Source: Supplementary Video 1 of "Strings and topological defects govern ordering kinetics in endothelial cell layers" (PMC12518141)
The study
The authors grow confluent layers of primary human aortic endothelial cells (HAOECs) in collagen-coated flow channels, pump medium over them at constant shear stress, image millimetre-sized areas for days, and compare the cells' orientation over time with a physical model of the layer.

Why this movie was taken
It is the basic raw recording of a layer under flow, without analysis overlays. Phase contrast, 10x air objective, stitched images; no fluorescent marker. Shear stress 20 dyn/cm², flow from left to right. In the paper's general protocol, flow is ramped up over about 1 h. Left: the large stitched field (scale bar 1 mm) with a dashed box. Right: enlarged view of that box (scale bar 100 µm). The printed clock runs from 0 to 64 h. Images were acquired every 20 min, but the movie has about 65 distinct frames, so probably about one per hour (inferred). The seeding density of this layer is not stated.

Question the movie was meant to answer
How do the shape, orientation and arrangement of the cells change, if at all, over time under constant flow?

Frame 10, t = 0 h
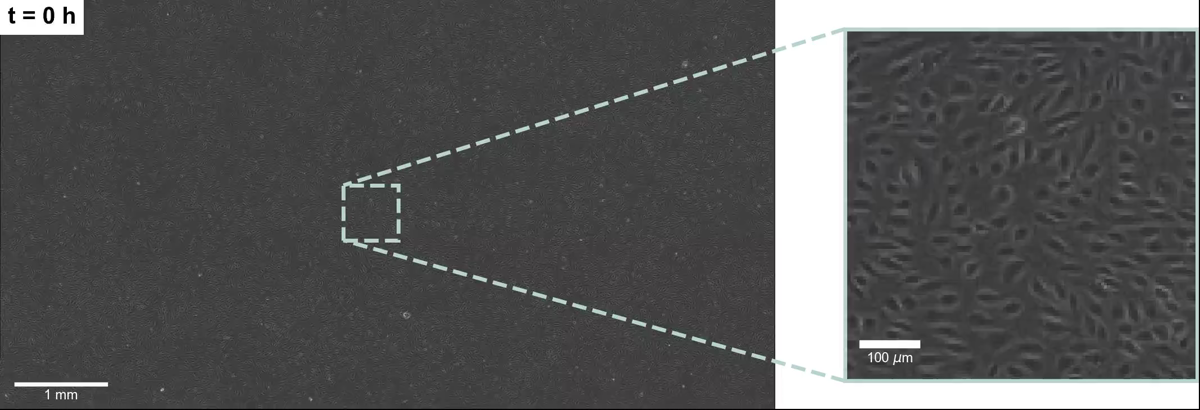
The aortic endothelium is a single sheet of flat cells that lines the artery and feels blood dragging across it. Its cells are held together by VE-cadherin junctions, anchored to matrix (here collagen) by integrins, and tensioned by actomyosin. In other work, shear is sensed through junctional PECAM-1, VE-cadherin and VEGF receptors, along with ion channels such as Piezo1 and the glycocalyx, and these signals remodel actin, junctions and adhesions over hours to days. Arterial endothelium commonly elongates along flow, though some endothelial layers orient across it, as umbilical vein cells do at 80 dyn/cm² but not at 14 (PMC9165505). The experiment tests how a whole layer of touching cells, each also constrained by its neighbours, responds to a steady 20 dyn/cm², an arterial-level stress.

At the start the layer is confluent, with no obvious gaps in the enlarged region. The cells range from round or oval to short spindles, and phase contrast shows mainly their thicker, probably nuclear centres, while most borders are too thin to resolve. Neighbours already share a direction in small patches: some groups lie near the flow axis, while others tilt or stand across it. The region as a whole leans weakly toward the flow axis, with roughly four in ten of the elongated cells within 20° of it, about twice the random share. Crowding and cell–cell contact probably make the patches; whether the lean predates flow or is already a first response cannot be told without an earlier frame. A few bright, rounded cells may be dividing or loosely attached.

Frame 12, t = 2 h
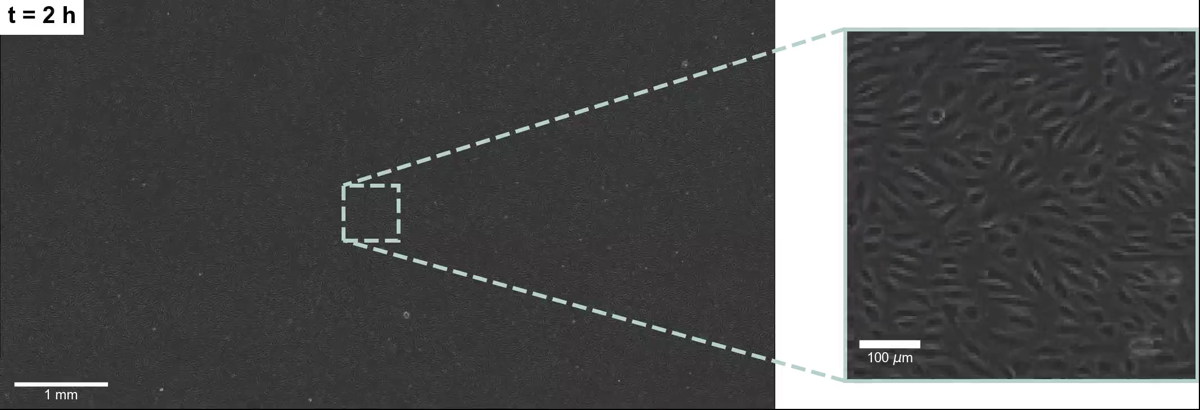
The cells respond within the first two hours by lengthening and turning toward the flow together. Many that were round or oval are now narrower spindles; their thick central bodies go from about 2.1 to 2.7 times longer than wide, and neighbours lie side by side in clearer bundles. Over the same two hours the region's lean toward the flow axis strengthens, and elongated cells standing steeply across it fall from about a quarter to under a tenth. Bundles still point different ways, some near the flow axis and others oblique, meeting in fan-like arrangements, so each cell probably lengthens along an axis set by both shear and its neighbours.

This is fast enough to come from remodelling of existing actin, junctions and adhesions, with little need for new gene expression, probably driven by shear-triggered Rho-family GTPase signalling. Flow may only recently have reached full strength if the ramp falls within this window. A slight focus change could exaggerate the slimmer look, but not the change of direction.

The sheet shows no obvious gaps, so junctions are holding. One bright, rounded cell stays in place from 1 to 2 h, suggesting an attached, possibly mitotic cell.

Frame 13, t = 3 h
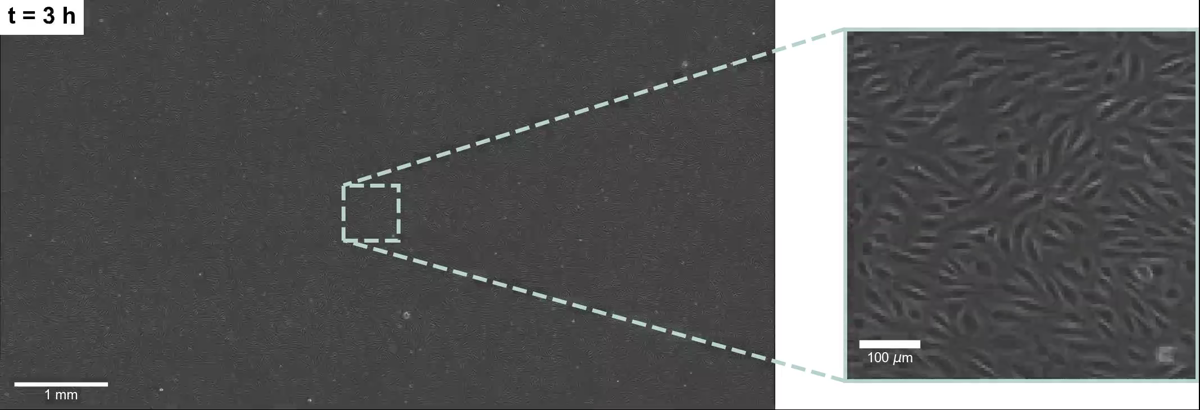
The layer is sorting itself out locally while its lean toward the flow roughly holds. More cells are now slim spindles, and side-by-side neighbours form longer, more continuous bundles, but the region's net alignment is no better than at 2 h. Around the middle of the enlarged region these bundles curve and fan into one another, many still steeply tilted to the flow. Elongated cells packed together tend to lie parallel, so neighbour contact probably holds these patches against the shear cue, and the fans mark places where differently oriented patches meet.

Some spindles keep nearly the same place and tilt over the hour, while other groups are hard to match. This suggests that cells shift and change shape within an intact sheet, probably by remodelling junctions and matrix adhesions, although hourly sampling cannot show individual paths.

The bright, rounded cell seen at 2 h is gone from its position, and no gap is visible there. It may have divided and flattened, or been a loosely attached cell that washed away; no daughter pair can be identified.

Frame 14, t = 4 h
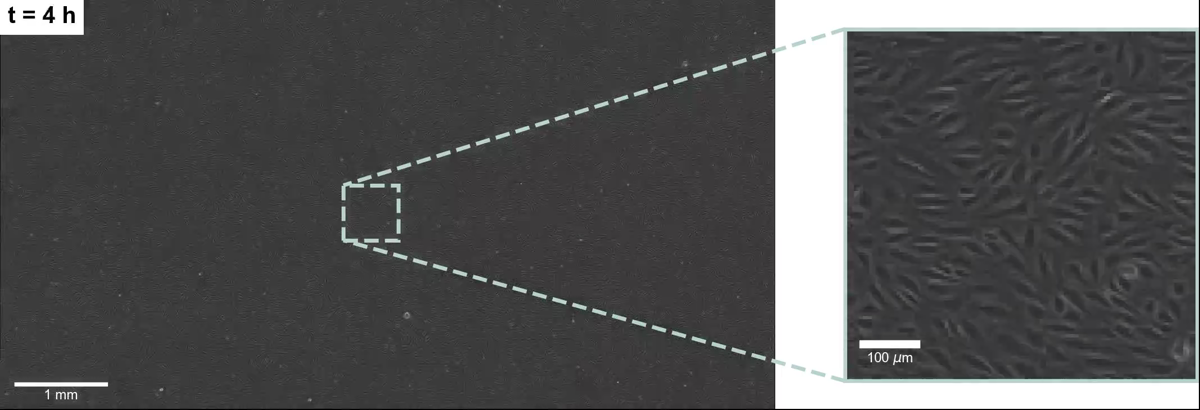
The layer keeps its lean toward the flow axis and consolidates it in patches. On the upstream side of the enlarged region, some cells already lay near that axis at 3 h, and at 4 h slim, near-parallel spindles form a somewhat more continuous group there. Just below, cells have narrowed yet stay oblique, and the steep bundles and fans around the middle persist, so the region's average direction hardly changes over the hour. Shear may be reinforcing patches whose direction already suits it, while misaligned patches resist because turning one cell means remodelling its junctions and adhesions along with its neighbours'. Chance local rearrangement could look the same over a single hour, and compression can make horizontal streaks look sharper.

The sheet still shows no obvious gaps. A bright, ring-like cell on the downstream side lies slightly upstream of a similar one at 3 h; if it is the same cell, it is attached and not simply carried by flow.

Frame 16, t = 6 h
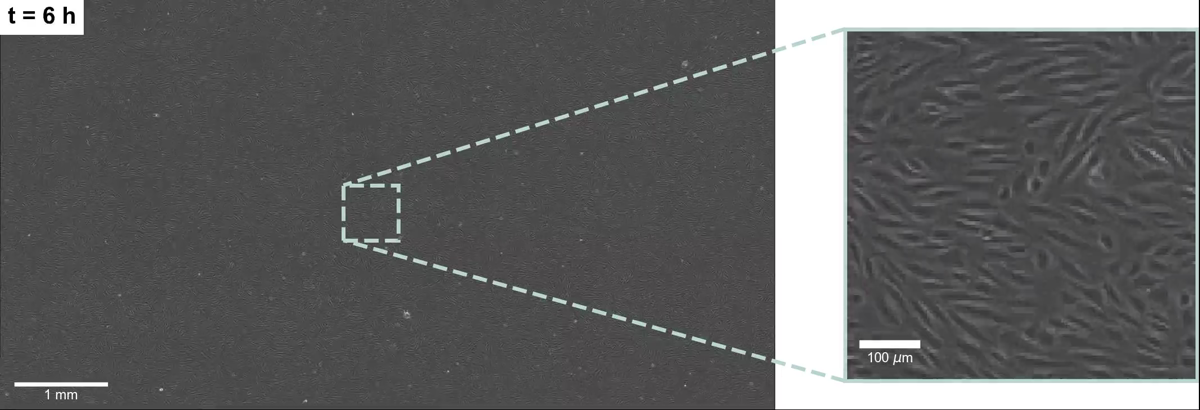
The layer is merging its small patches into larger domains, and its lean toward the flow axis creeps up, though regionally. Through 5 and 6 h, cells across the upper and mid-upstream parts of the enlarged region become longer, slimmer and closer to the flow axis, and parts of the central fan give way to this direction. About half of the elongated cells now lie within 20° of flow.

Flow is not the only guide. Toward the lower upstream corner, short oblique cells become a long, tightly packed oblique bundle, and a bundle of opposite tilt persists near the middle. Neighbours probably stabilise a shared axis through junctions and aligned actin, even when it is not the flow's. Beside the middle bundle, a few cells remain oval, perhaps because adjoining domains pull them different ways.

The ring-like cell seen at 4 h is no longer identifiable at 5 h. No obvious gap marks its place, so its fate is unknown.

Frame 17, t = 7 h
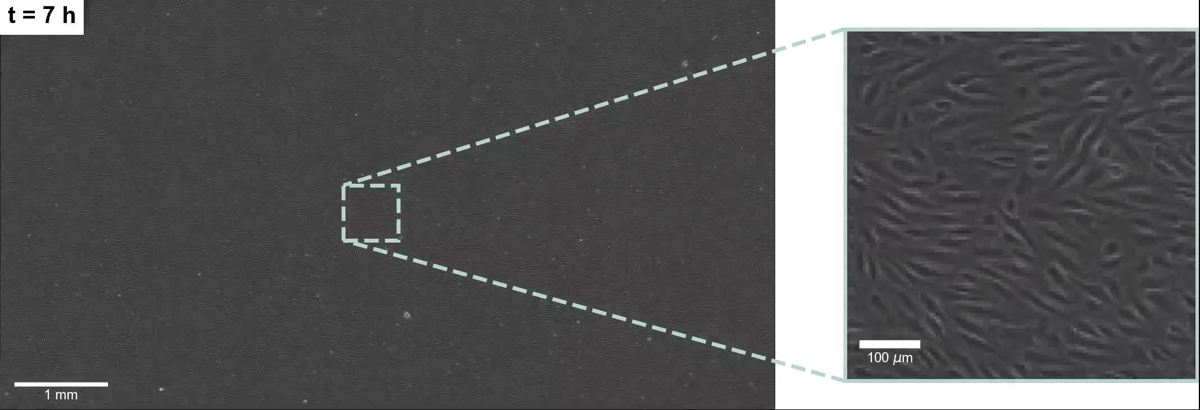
The layer has stopped gaining alignment with flow over this hour; its domains trade ground instead. Below the middle of the upstream side, side-by-side rows already near the flow axis at 6 h hold that direction, while cells around and farther upstream tilt slightly more off it. The oblique bundle in the lower upstream corner, which looked stable at 6 h, is shorter and less continuous, but the cells there stay about as tilted. Farther upstream, cells still tilt one way above and the other way below, arching around the flow-aligned cells. Such bending probably lets neighbours stay nearly parallel while the sheet's direction changes.

Resistance persists too: the steep bundle above the middle remains at roughly 50° to flow, and a tight cluster of differently tilted cells now lies just upstream of and below it.

Two neighbouring bright cells in the upper upstream part can be tentatively matched, both displaced downstream by very roughly 15 µm. Cells may therefore migrate together as they reshape, though small registration errors could contribute. No gaps are obvious.

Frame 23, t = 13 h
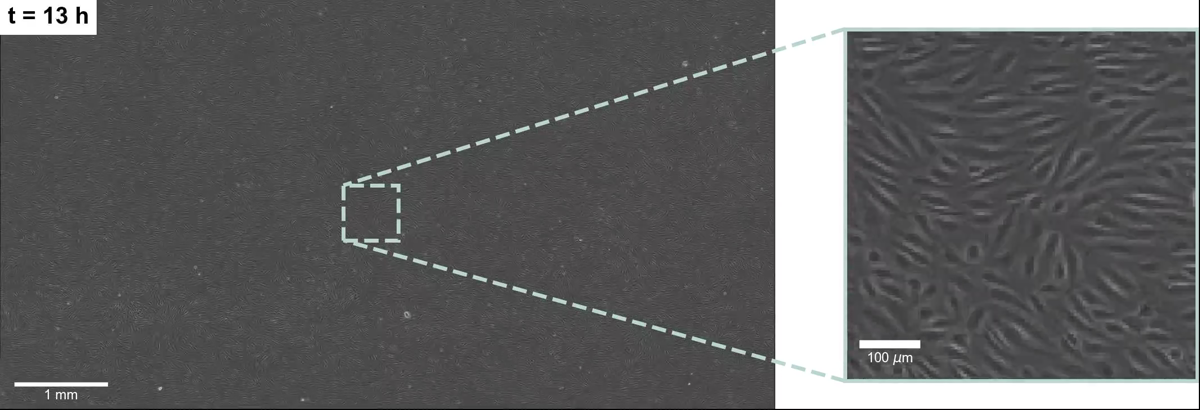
The layer is sharpening its domains rather than converging steadily on the flow axis, and a lasting mismatch is born beside the middle. There, a fan of steep cells persists through all six hours and grows against rows of opposite tilt below it. Between 10 and 12 h its edge opens into two opposite orientational defects, a comet-like (+1/2) one downstream and a trefoil-like (−1/2) one upstream, which separate from about 50 to more than 120 µm. Such a mismatch cannot be erased by turning one cell; many neighbours must remodel junctions and adhesions together. Across the upper and downstream parts, cells meanwhile form longer, smoother rows near the flow axis.

Some progress reverses. On the upstream side, rows tilt progressively farther off flow, from about 20° at 7 h to over 30° by 12 h. Below them, cells become shorter, more oval and mixed in direction, most clearly at 12–13 h. Competing neighbours may be pulling these cells out of order, or migration may have brought different cells into this fixed window.

A bright, rounded cell at 11 h, possibly mitotic, cannot be followed to identifiable daughters. The sheet still shows no obvious gaps.

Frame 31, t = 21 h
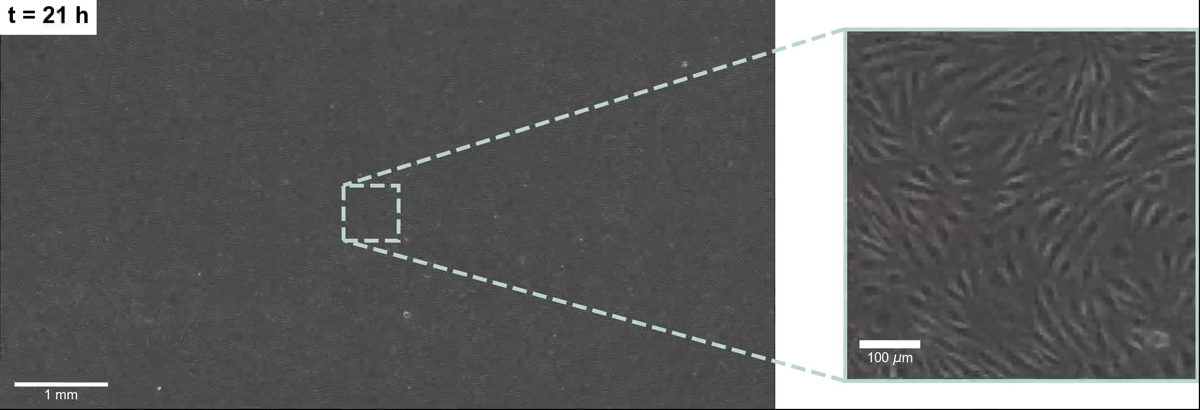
The layer is turning away from the flow axis across much of the enlarged region, so most of the early lean toward flow is lost here. The long downstream rows still lie near this axis at 14 h. By 17–18 h many cells there are shorter and more oval, and by 20–21 h groups of short spindles stand steeply across the flow. Cell bodies average about 3 times longer than wide at 13 h but only 2.2 times by 20 h, so cells seem to lose elongation before extending along a new axis, probably by loosening and rebuilding actin bundles and adhesions, although migration could have brought in different cells.

The turning is collective: steep spindles in the upper downstream part grow from a few cells into a fan by 18 h, and curved oblique-to-steep bundles spread below. Forces between neighbours probably outweigh shear locally. A general crosswise response is unlikely: the authors' orientation map shows most of the wider layer staying within 45° of flow, and in umbilical vein layers crosswise alignment was seen at a fourfold higher stress than here (PMC9165505). Softer contrast at 20–21 h may exaggerate the shortening.

A bright, irregular cluster at 21 h may be rounded or dying cells, with no clear gap around it.

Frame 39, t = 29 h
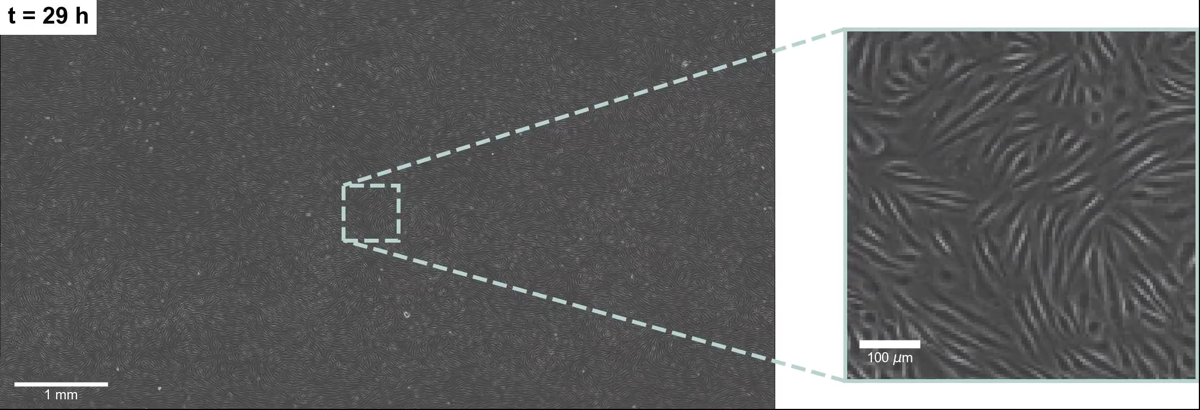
The cells are partly lengthening again along new, often crosswise axes, while the region as a whole loses its net direction: by 26–29 h about as many cells lie across the flow as along it. Short spindles just downstream of the middle persist at 22 h. By 24–25 h they have given way to a steep, curved bundle, which becomes longer and more tightly packed by 28–29 h. Its cells bend toward a narrow convergence on the downstream side, where other rows fan out. Neighbours probably rebuild actin bundles and adhesions in parallel, each row guiding the next. Sharper contrast exaggerates the lengthening but cannot explain the new arrangement.

Order spreads unevenly. Upstream of this bundle, oval cells are conspicuous at 25–26 h, but mostly slim spindles occupy that area by 28–29 h, some in rows near the flow axis. Local alignment is therefore strengthening without one shared direction. In other spindle-cell layers, such convergences are orientational defects, which cells remove only by reorganising collectively.

Part of the bright cluster is still recognisable at 23 h and is gone by 24 h, leaving no obvious gap; its fate is unknown.

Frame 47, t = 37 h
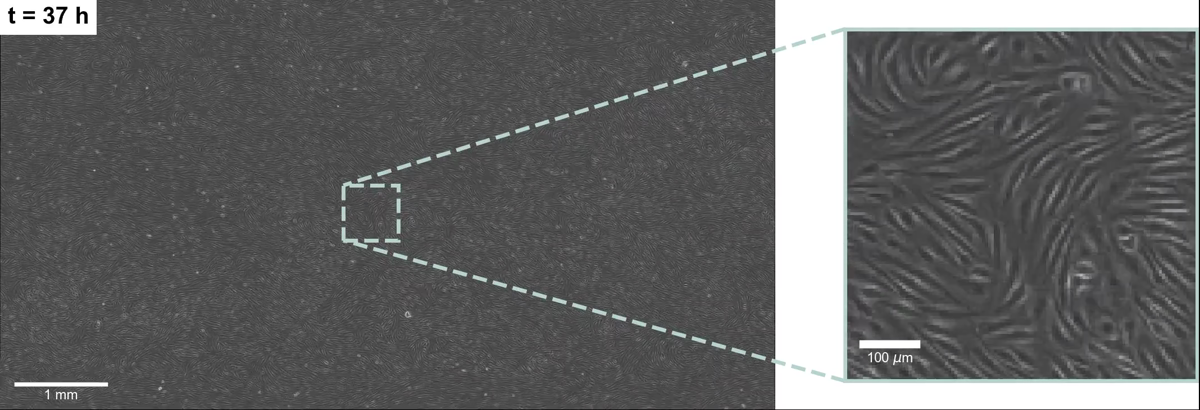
The layer is joining its bundles into longer, smoothly curved rows, while the mismatch at the downstream convergence survives. By 32–34 h the steep bundle there extends into an arch that bends from crosswise toward the flow axis. By 36–37 h the rows just downstream lie closely packed near that axis, and oval cells above them at 30–33 h have largely given way to spindles. The region has begun to lean toward flow again, so the crosswise turn at 21 h was not a settled direction either.

The arch wraps around the upstream side of rows that fan out downstream, forming a comet-shaped (+1/2) orientational defect. It stays within about 40 µm for eight hours, so smoother surroundings probably bend around it rather than remove it. A trefoil-shaped (−1/2) partner persists just as steadily on the upstream side of the steep bundle.

Bright, rounded cells recur from 32 h onward below the comet, roughly 100 µm from its core. In other epithelia, compression builds at the head of such defects and extrusion is commoner near them (PMC10112887); these cells lie off the head, so division, poor attachment or local disorder is at least as likely. No clear gap opens.

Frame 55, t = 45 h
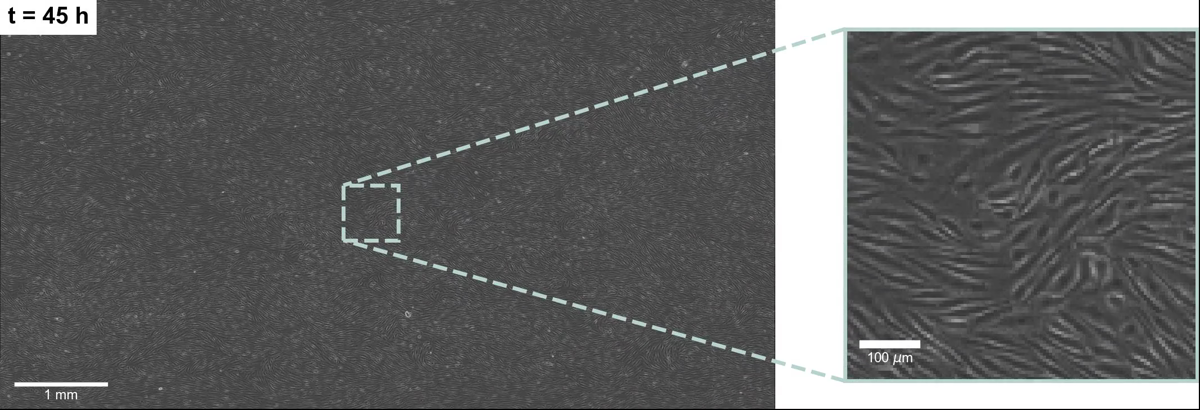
The layer is returning toward the flow axis, this time over much of the enlarged region: by 45 h hardly any cells stand steeply across it. In the upper upstream corner, a curved whorl of steep cells at 40 h gives way to rows near this axis by 44–45 h. Oblique rows on the upstream side also flatten toward it. Shear probably supplies a weak but constant bias that gains ground as neighbours come to share a direction, although earlier reversals argue against calling this settled.

The steep arch tilts progressively through 40–42 h and by 45 h has become an oblique band of shorter cells, some oval, so my idea that its surroundings would bend around it without removing it was too static. Defects are cancelling as it tilts: the long-lived trefoil upstream of it disappears by 44 h, and the comet core sinks to meet an opposite defect about 60 µm away at 45 h. As at 21 h, cells seem to lose elongation while their axis is being revised, probably as actin and adhesions are rebuilt.

Mismatch remains between this band and the rows fanning downstream. Bright cells persist close to the core, so a brief mitosis cannot explain the whole cluster; crowding or poor attachment might. No clear gap opens.

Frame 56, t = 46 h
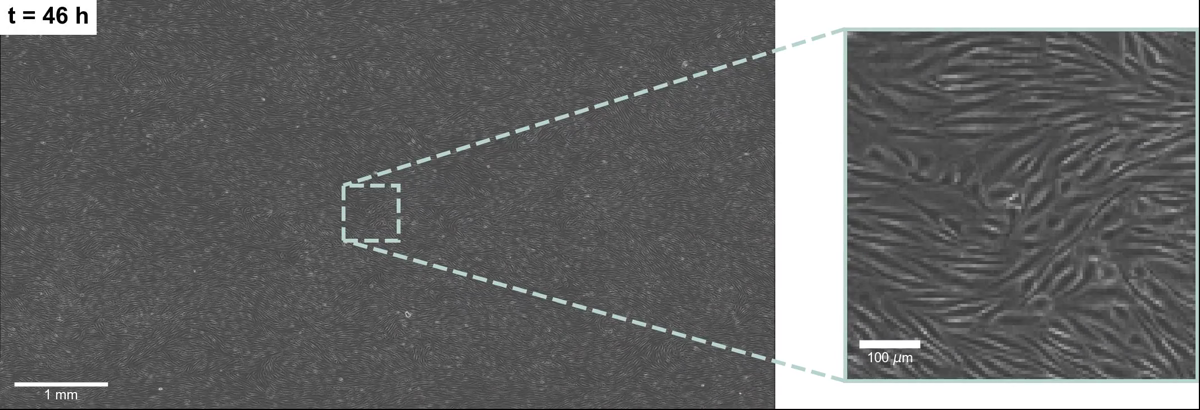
The layer largely heals its old downstream mismatch within this hour: the comet core and the opposite defect that faced it at 45 h are no longer distinct at 46 h, so they have probably met and cancelled. Downstream of the middle, spindles now form smoother oblique rows that curve into the flow-aligned rows above, continuing the 45 h return by bending, while oval cells and small-scale disorder remain below.

The cells are meanwhile losing elongation where two upstream domains meet. Above this seam, spindles stay near the flow axis; below it, oblique rows barely move, and one distinctive pair stays almost in place. Between them, the few oval cells at 45 h become a chain of short, rounded-looking cells by 46 h. At least two were already there with fainter outlines, so sharper contrast explains part of the change, but a slim cell beside them seems to have widened. Cells at such a seam probably receive conflicting cues from neighbours and keep less aligned actin. Thickening or weaker adhesion could look similar.

Smooth grey areas along the seam probably hold thinly spread cells; no clear gap is visible.

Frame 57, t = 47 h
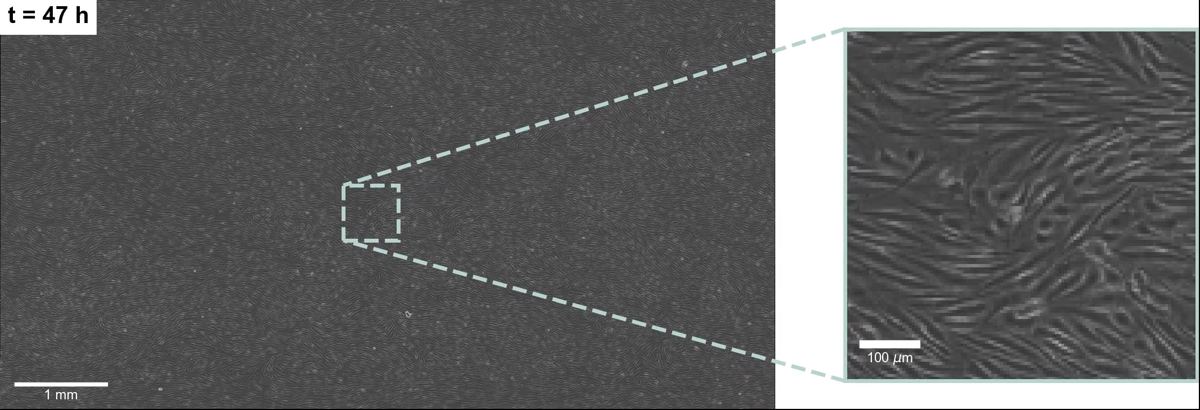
The cells at the upstream seam are rearranging within an hour, while the aligned domains on either side hold their direction. Two short cells remain at the upstream end of the chain seen at 46 h, but farther along its distinct rounded outlines give way to a bright, irregular cluster. Neighbours may have crowded together and thickened there, or one may be dividing or detaching; the cells cannot be matched well enough to choose. So the chain was a short-lived arrangement, not a stable row of rounded cells.

A slim, dark spindle or cell process now lies obliquely across the seam, against the tilt of the rows below. Lengthening can therefore occur here without agreeing with either domain, perhaps because a cell is pushing between loosely ordered neighbours. Below, the distinctive pair barely moves, which argues against whole-sheet sliding. Bright cells also persist around the old downstream core, and no clear gap opens, suggesting that the junctions accommodate this local disorder.

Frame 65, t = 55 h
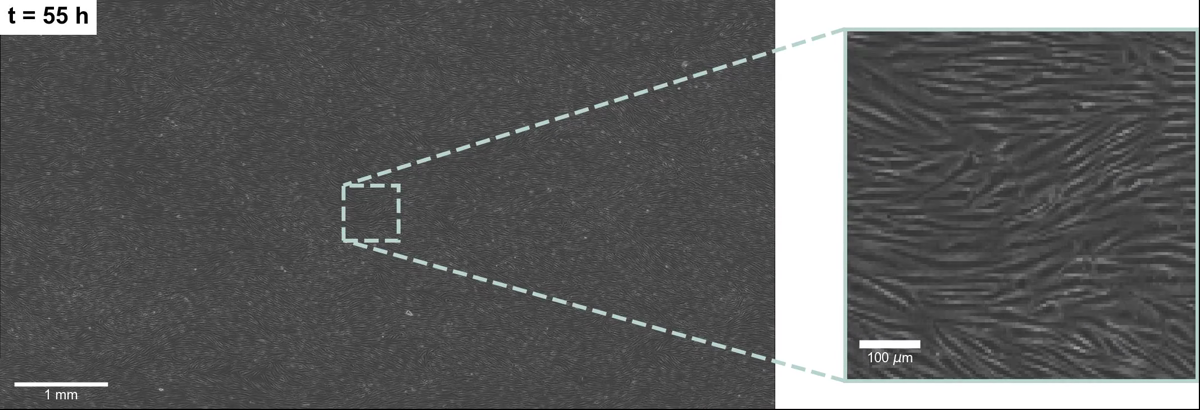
The layer is resolving its mismatch in this region, and the return toward flow seen at 45 h has now lasted ten hours. Short, oval cells at the upstream seam and old downstream core persist through 50–51 h, then largely give way to slim spindles by 54–55 h, when cell bodies are more elongated than at any earlier hour. A bundle tilted against the middle rows holds below the core until about 52 h and is mostly replaced by rows nearer the flow axis by 55 h. Once enough neighbours share an axis, shear and cell–cell contact probably push the same way, so disordered cells can rebuild actin and lengthen. A small pair of opposite defects at the seam comes and goes until 52 h; from 53 h none can be made out in the region, so the last pairs have probably met and cancelled here.

Alignment is incomplete: an oblique band still crosses the middle at about 20° to flow, its cells longer and more parallel, and oblique bundles remain near the lower edge. A bright, compact cell appears at 54 h and is gone at 55 h, possibly in mitosis, though debris or a loose cell is equally possible. No clear gap opens.

